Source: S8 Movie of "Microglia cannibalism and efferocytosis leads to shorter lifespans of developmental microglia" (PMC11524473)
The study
The authors film microglia, the resident phagocytes of the brain, in living, anaesthetised zebrafish larvae and follow individual cells over time to learn how they behave and what becomes of them.

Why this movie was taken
It is one of three representative 24 h recordings (S6 to S8, all captioned "example 1") of larvae under the standard imaging conditions. The fish is Tg(pu1:GAL4; UAS:GFP), starting at 4 days post fertilization, with no drug or injury mentioned. Cytosolic GFP, shown in grey, is driven by pu1 regulatory regions and labels microglia; pu1 also labels other macrophages. The authors call GFP-negative inclusions inside a microglia "vacuoles". Single panel, spinning disk confocal, dorsal mount, one frame every 5 min, 289 frames; printed clock 00:00 to 24:00 (h:min). No scale bar is visible in the first or last frame. Circles and squares that may appear are the authors' annotations, not signal.

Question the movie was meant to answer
How do the shape, movement and number of individual GFP-labelled cells behave over 24 h of continuous imaging, and does anything change as imaging goes on?

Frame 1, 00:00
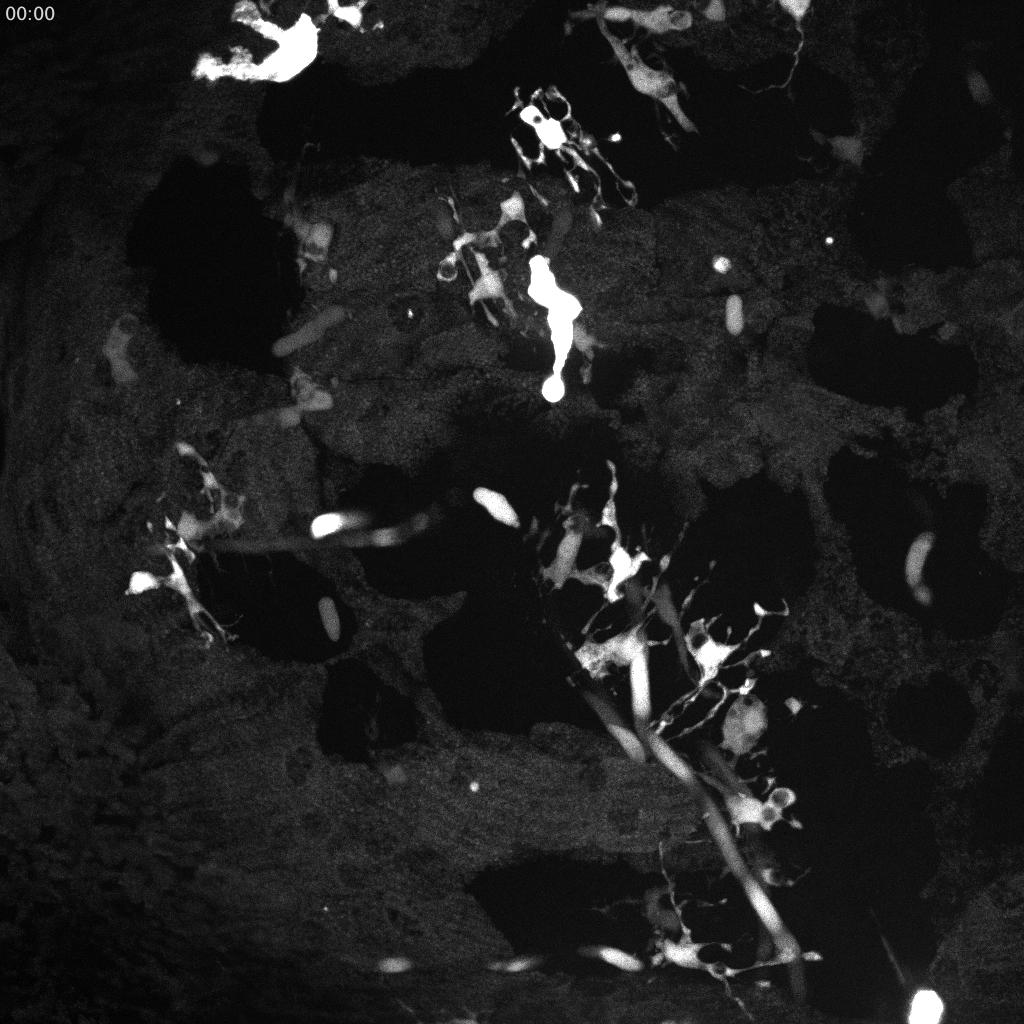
Microglia are the brain's resident phagocytes. At 4 days post fertilization they sit among developing neurons, where in other larval zebrafish work they extend and retract processes, move their somata and engulf dying neurons, digesting them in phagosomes. Cytosolic GFP fills the cell body and branches but is excluded from engulfed material, so inclusions appear as GFP-negative vacuoles. Following these cells for 24 h tests whether they keep surveying, feeding and surviving, or whether their shape and number change.

At the start, many of the cells look like active, surveying microglia: compact somata send out branched processes, several ending in swellings or loops. Some carry rounded, GFP-rimmed vacuoles, consistent with engulfed debris, although one frame cannot show uptake or digestion. The population is mixed, because a few very bright cells are thick and smooth with few branches. These could be amoeboid microglia or other pu1-positive macrophages. Brightness varies widely between cells, probably reflecting uneven GAL4/UAS expression and depth as much as cell state.

The smooth rods and long streaks, some lined up end to end, do not look like microglia. They are probably labelled blood cells smeared by flow along vessels, so they should not be counted. Movement, division and death cannot yet be judged.

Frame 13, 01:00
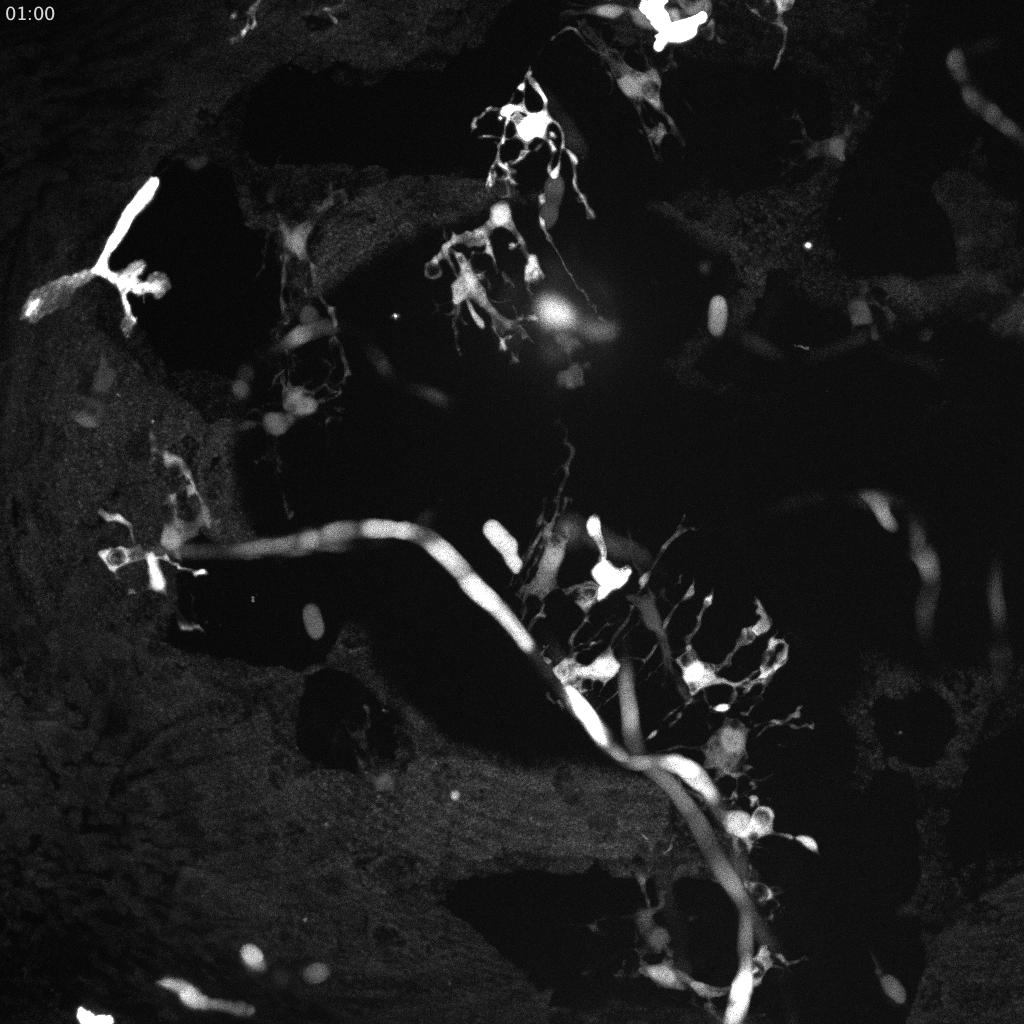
The branched microglia are surveying from nearly fixed positions: their somata keep their neighbours while branches extend, retract and loop over minutes, probably through local actin remodelling. The bright upper-central cell rearranges its arbor and sends out longer branches. GFP-rimmed vacuoles persist, but I see no complete engulfment, and no clear division or death in cells that can be followed.

The thick bright cells behave differently. One drifts, then apparently covers more than ten soma widths within about 30 min, changing from a broad mass to a forked shape. That suggests amoeboid migration by a peripheral macrophage or other pu1-positive leukocyte. The central smooth cell retracts its tail, rounds up, then blurs; spreading loss of background tissue suggests a focal shift, so this is not evidence of death.

Streaks come and go along the same curved paths, supporting blood flow. One correction: several smooth rods stay put for the hour, so they are not flow-smeared cells; their identity is unclear.

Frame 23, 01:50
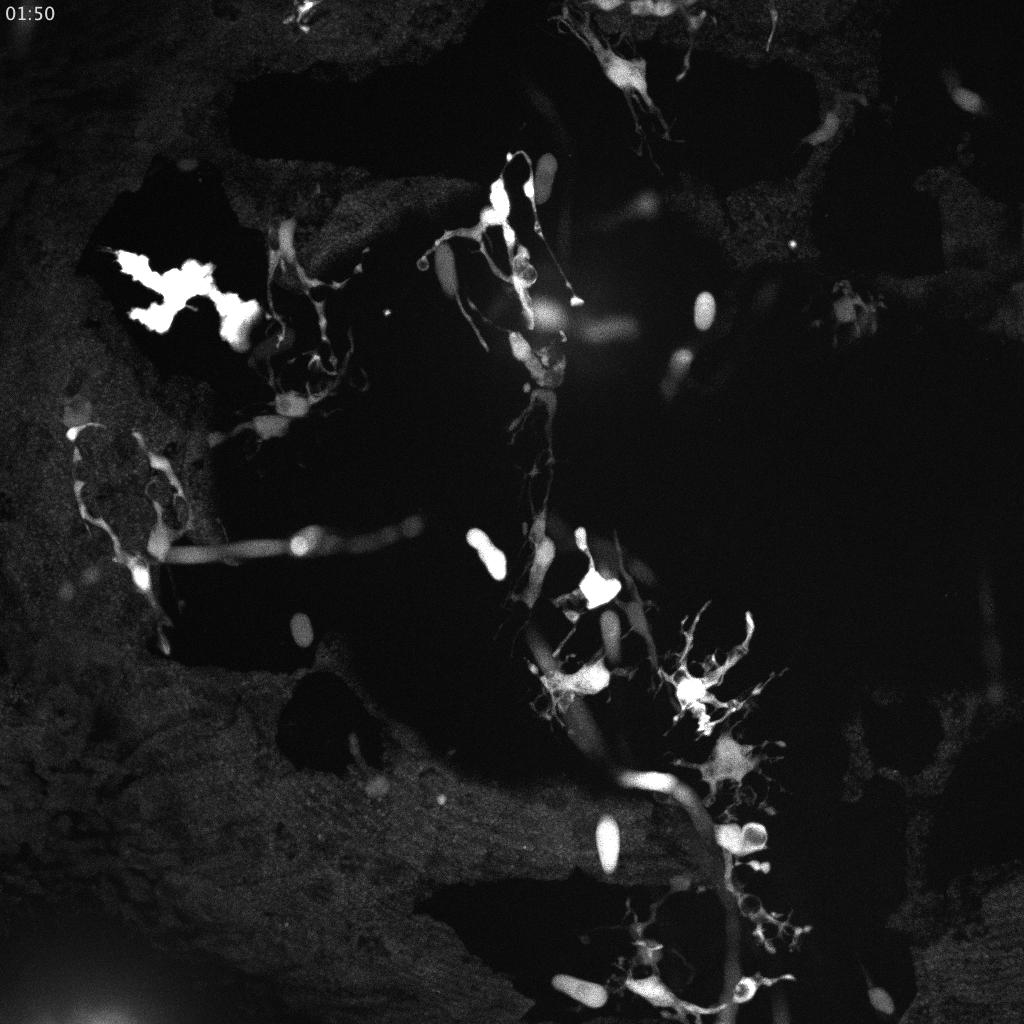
Microglia do more here than sweep branches around a fixed soma. The bright upper-central cell trims its arbor by 01:25, then shifts about two or three soma widths toward its neighbour by 01:50, well beyond the slight shared drift. Earlier I described nearly fixed somata; this cell shows they can relocate, probably by actomyosin contraction pulling the body along an established branch, though overlap with the neighbour blurs ownership of some processes.

The leftmost cell sends out a long beaded process between 01:15 and 01:25 and keeps it, its tip beside a faint rounded body that was already there. This could be directed sampling of a target or chance overlap. Its GFP-rimmed vacuole is no longer distinct, but digestion cannot be separated from a change of focus. Meanwhile, the bright right-hand cell pulls in its looped branches and becomes more compact; the vacuole in a cell below it persists.

A thick, highly motile cell, probably the earlier one, switches between stretched and lobed forms, again fitting amoeboid migration. I see no clear division or death.

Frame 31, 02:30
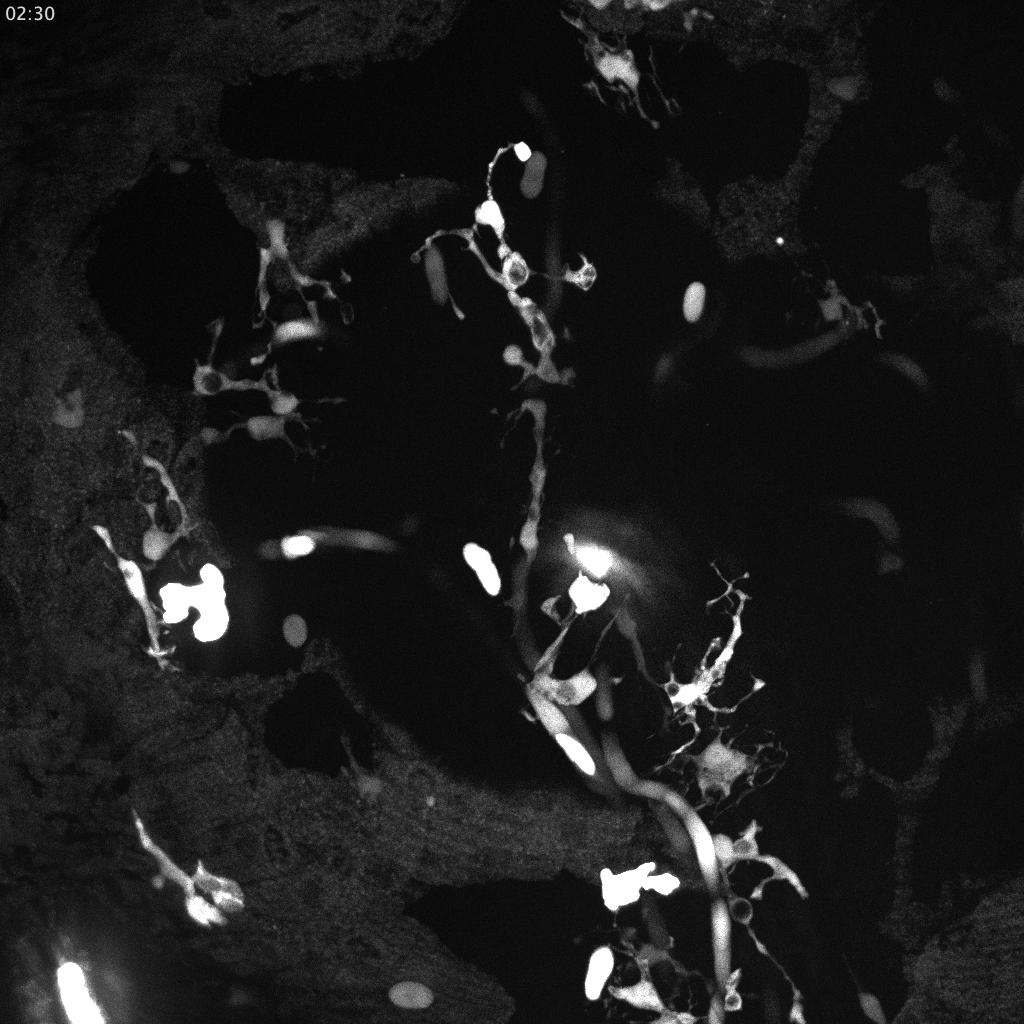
The microglia are redirecting branches toward and around possible targets. One left-hand cell extends a long process toward the midline by 02:15, withdraws it by 02:25, and grows one the opposite way; at 02:30 this ends around a rounded GFP-negative inclusion. The bright upper-central cell loses its long descending branches and makes a shorter side branch with a cup-like, GFP-rimmed tip. Both fit branch-mediated phagocytosis, probably through local actin assembly, but neither shows cargo being enclosed and carried to the soma. The leftmost cell withdraws its beaded process while the faint rounded body remains, so that probing ended without visible uptake.

Several very bright, thick cells now occupy the field, so my earlier single motile cell may have been more than one, and identities across 5 min gaps are uncertain. They change shape between frames, and a newly visible vacuolated one is probably a migrating phagocyte. Their entry cannot be counted as microglial proliferation; I see no clear division or death.

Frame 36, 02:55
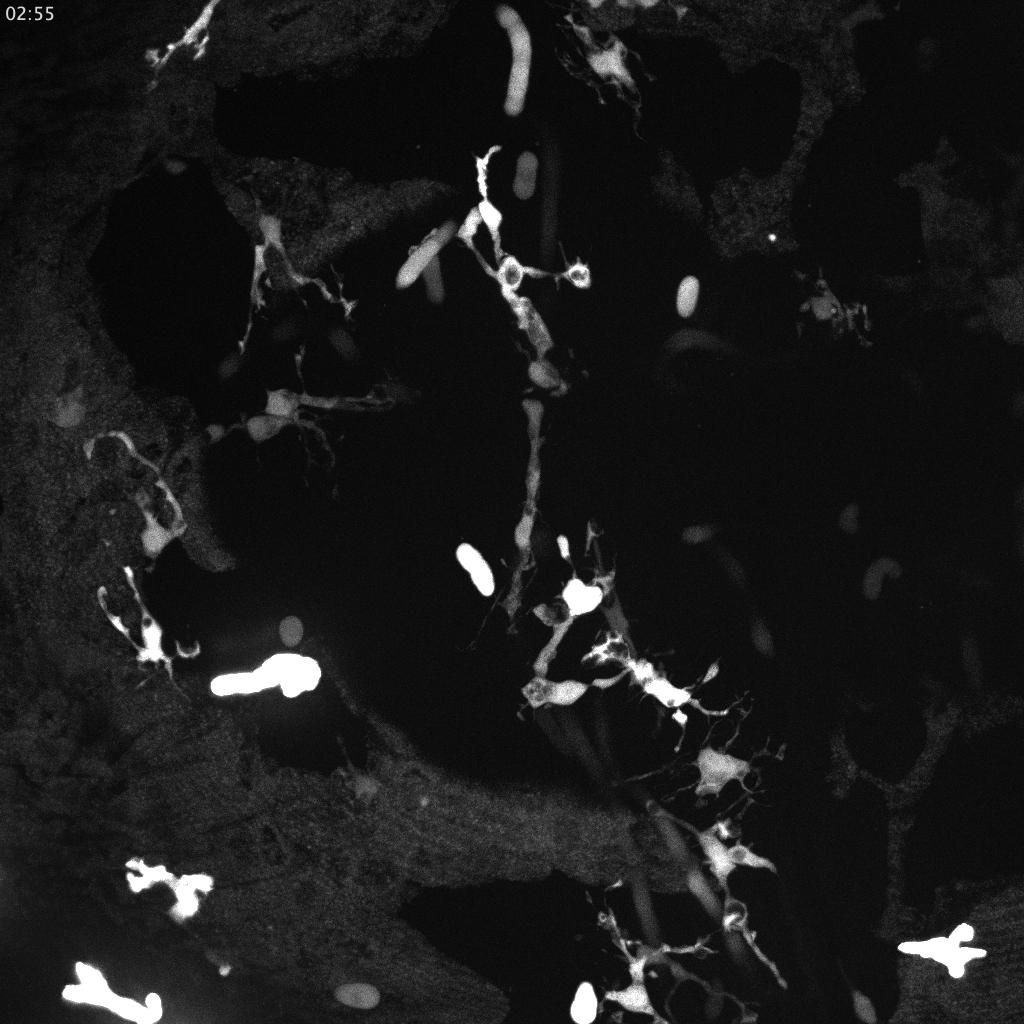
The leftmost microglia moves its body along its own branch. It is spindle-shaped at 02:30; its soma slides toward the end away from its vacuolated neighbour and compacts by 02:40, then sends out new branches by 02:45, one forming a hook by 02:55. Contraction behind the soma followed by actin-driven regrowth is a likely mechanism. The bright right-hand cell similarly gives up its long branch after 02:45 and stretches toward a neighbour.

Probing does not always end in visible feeding. The left-hand branch around a GFP-negative inclusion is gone by 02:45, with no clear vacuole delivered to the soma, and the cell regrows toward the midline. An aborted attempt is plausible: in the larval optic tectum about 40% of phagocytic cups fail to close into a phagosome (PMC9674339). The upper-central cup tightens into a ring, perhaps a closing phagosome, but stays on its branch.

The thick amoeboid cells keep travelling and reshaping; one passes a second faint rounded body, nearer the midline than the one the leftmost microglia probed, without removing it. I see no clear division or death.

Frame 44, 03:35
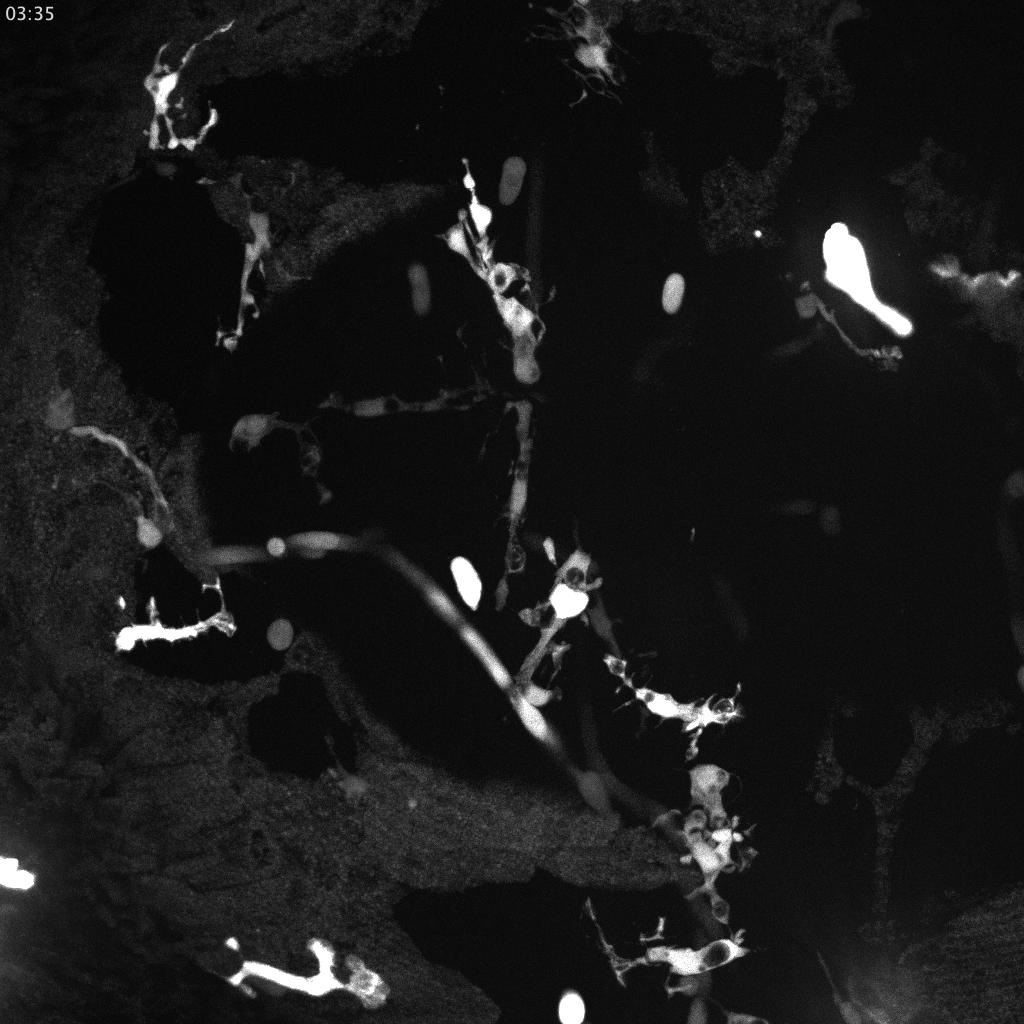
Microglia are now forming phagosome-like structures at branch tips. The bright right-hand cell loops the end of one branch by 03:10 and carries a distinct GFP-rimmed sphere on the opposite branch by 03:15; that one becomes smaller by 03:35, while another rim forms on the far side at 03:30 and lies nearer the body five minutes later. Actin-driven closure and retraction are probable, but cargo and digestion are unseen. The upper-central cell's ringed side branch shortens over about 20 min and is gone by 03:35, which strengthens the earlier phagosome reading, though no additional vacuole is clearly delivered.

Bodies also follow branches. A lower cell shifts toward its looped branch and ends with a large vacuole in its body. Toward the midline, one of two touching left-hand bodies probably slides along the lengthened branch; because both were already present, this is not evidence of division. The finely branched cell below the bright one loses most processes and becomes compact, beside a vacuole-rich neighbour. I see no clear death.

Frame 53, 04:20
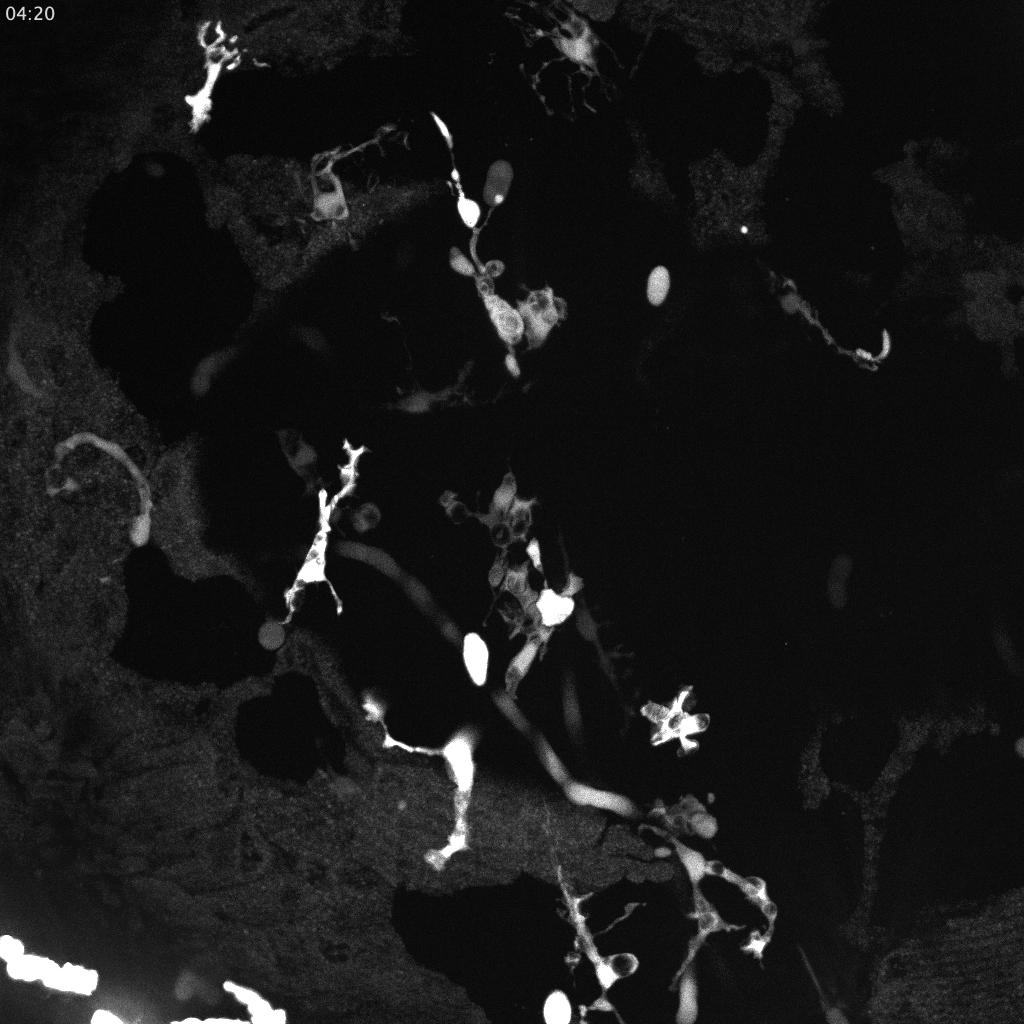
Microglia are now relocating their bodies along branches they have already extended. The bright cell on the far side of the faint rounded body sends a long branch past it by 03:50; at 04:00 its soma apparently lies near where that branch ended, several soma widths away, and by 04:20 it has grown a new long process onward. Actomyosin contraction behind a branch-anchored soma would explain this extend-then-jump rhythm. The rounded body remains, so contact again brings no visible uptake.

Vacuoles travel with moving cells: the lower microglia slides toward its branched side, its large vacuole now bulging from the body. A vacuole-rich neighbour bends a long branch into an arc studded with vacuoles, while the midline cells draw together into a vacuolated cluster. New uptake there cannot be separated from gathering of older cargo.

The bright right-hand cell withdraws its ring-tipped branches and becomes a compact star with short, thick arms, without a clearly traceable vacuole delivery. Thick amoeboid cells keep passing through; I see no clear division or death.

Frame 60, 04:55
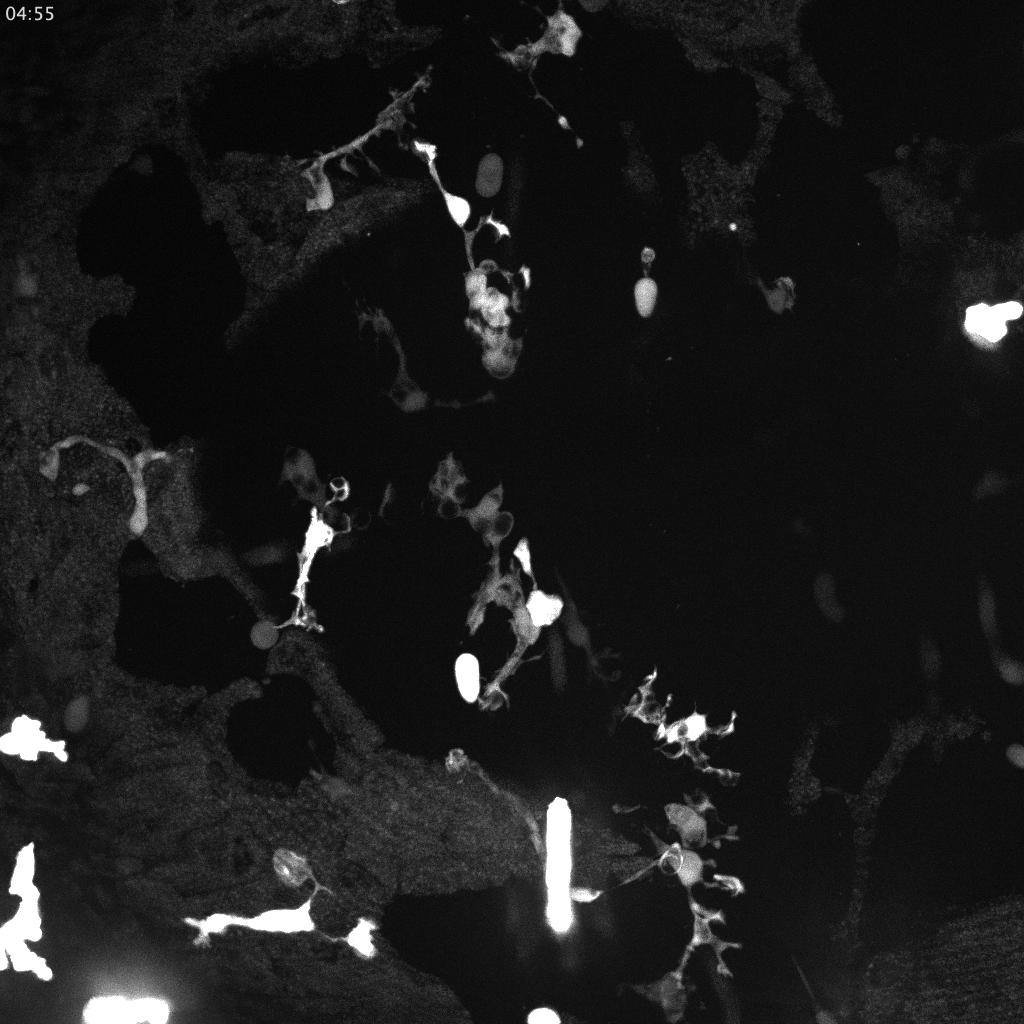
Compact microglia are reopening their arbors while others draw theirs in. The star-shaped right-hand cell lengthens its arms by 04:30 and has branches on both sides of its soma by 04:55, so its compact form was reversible rather than a sign of decline. Its vacuole-rich neighbour gives up the vacuole-studded arc between 04:30 and 04:40 and later shows a large GFP-rimmed ring at its body. Cargo transport is likely but untracked. A far-right cell loses its hooked process and becomes a small rounded body; retraction, a focal shift or early decline could explain this.

The bright left-hand cell spreads a tuft against a faint rounded body by 04:50, which remains, while a ring appears on its opposite branch.

A thick cell stretches, then travels several soma lengths, fitting amoeboid migration. A smooth rod arriving at 04:25 stays beside the lower microglia, obscuring its vacuole; it may be a leukocyte lodged in a vessel. A stationary oval gains a ring-tipped projection, suggesting a living cell, unless another overlaps it. I see no clear division or death.

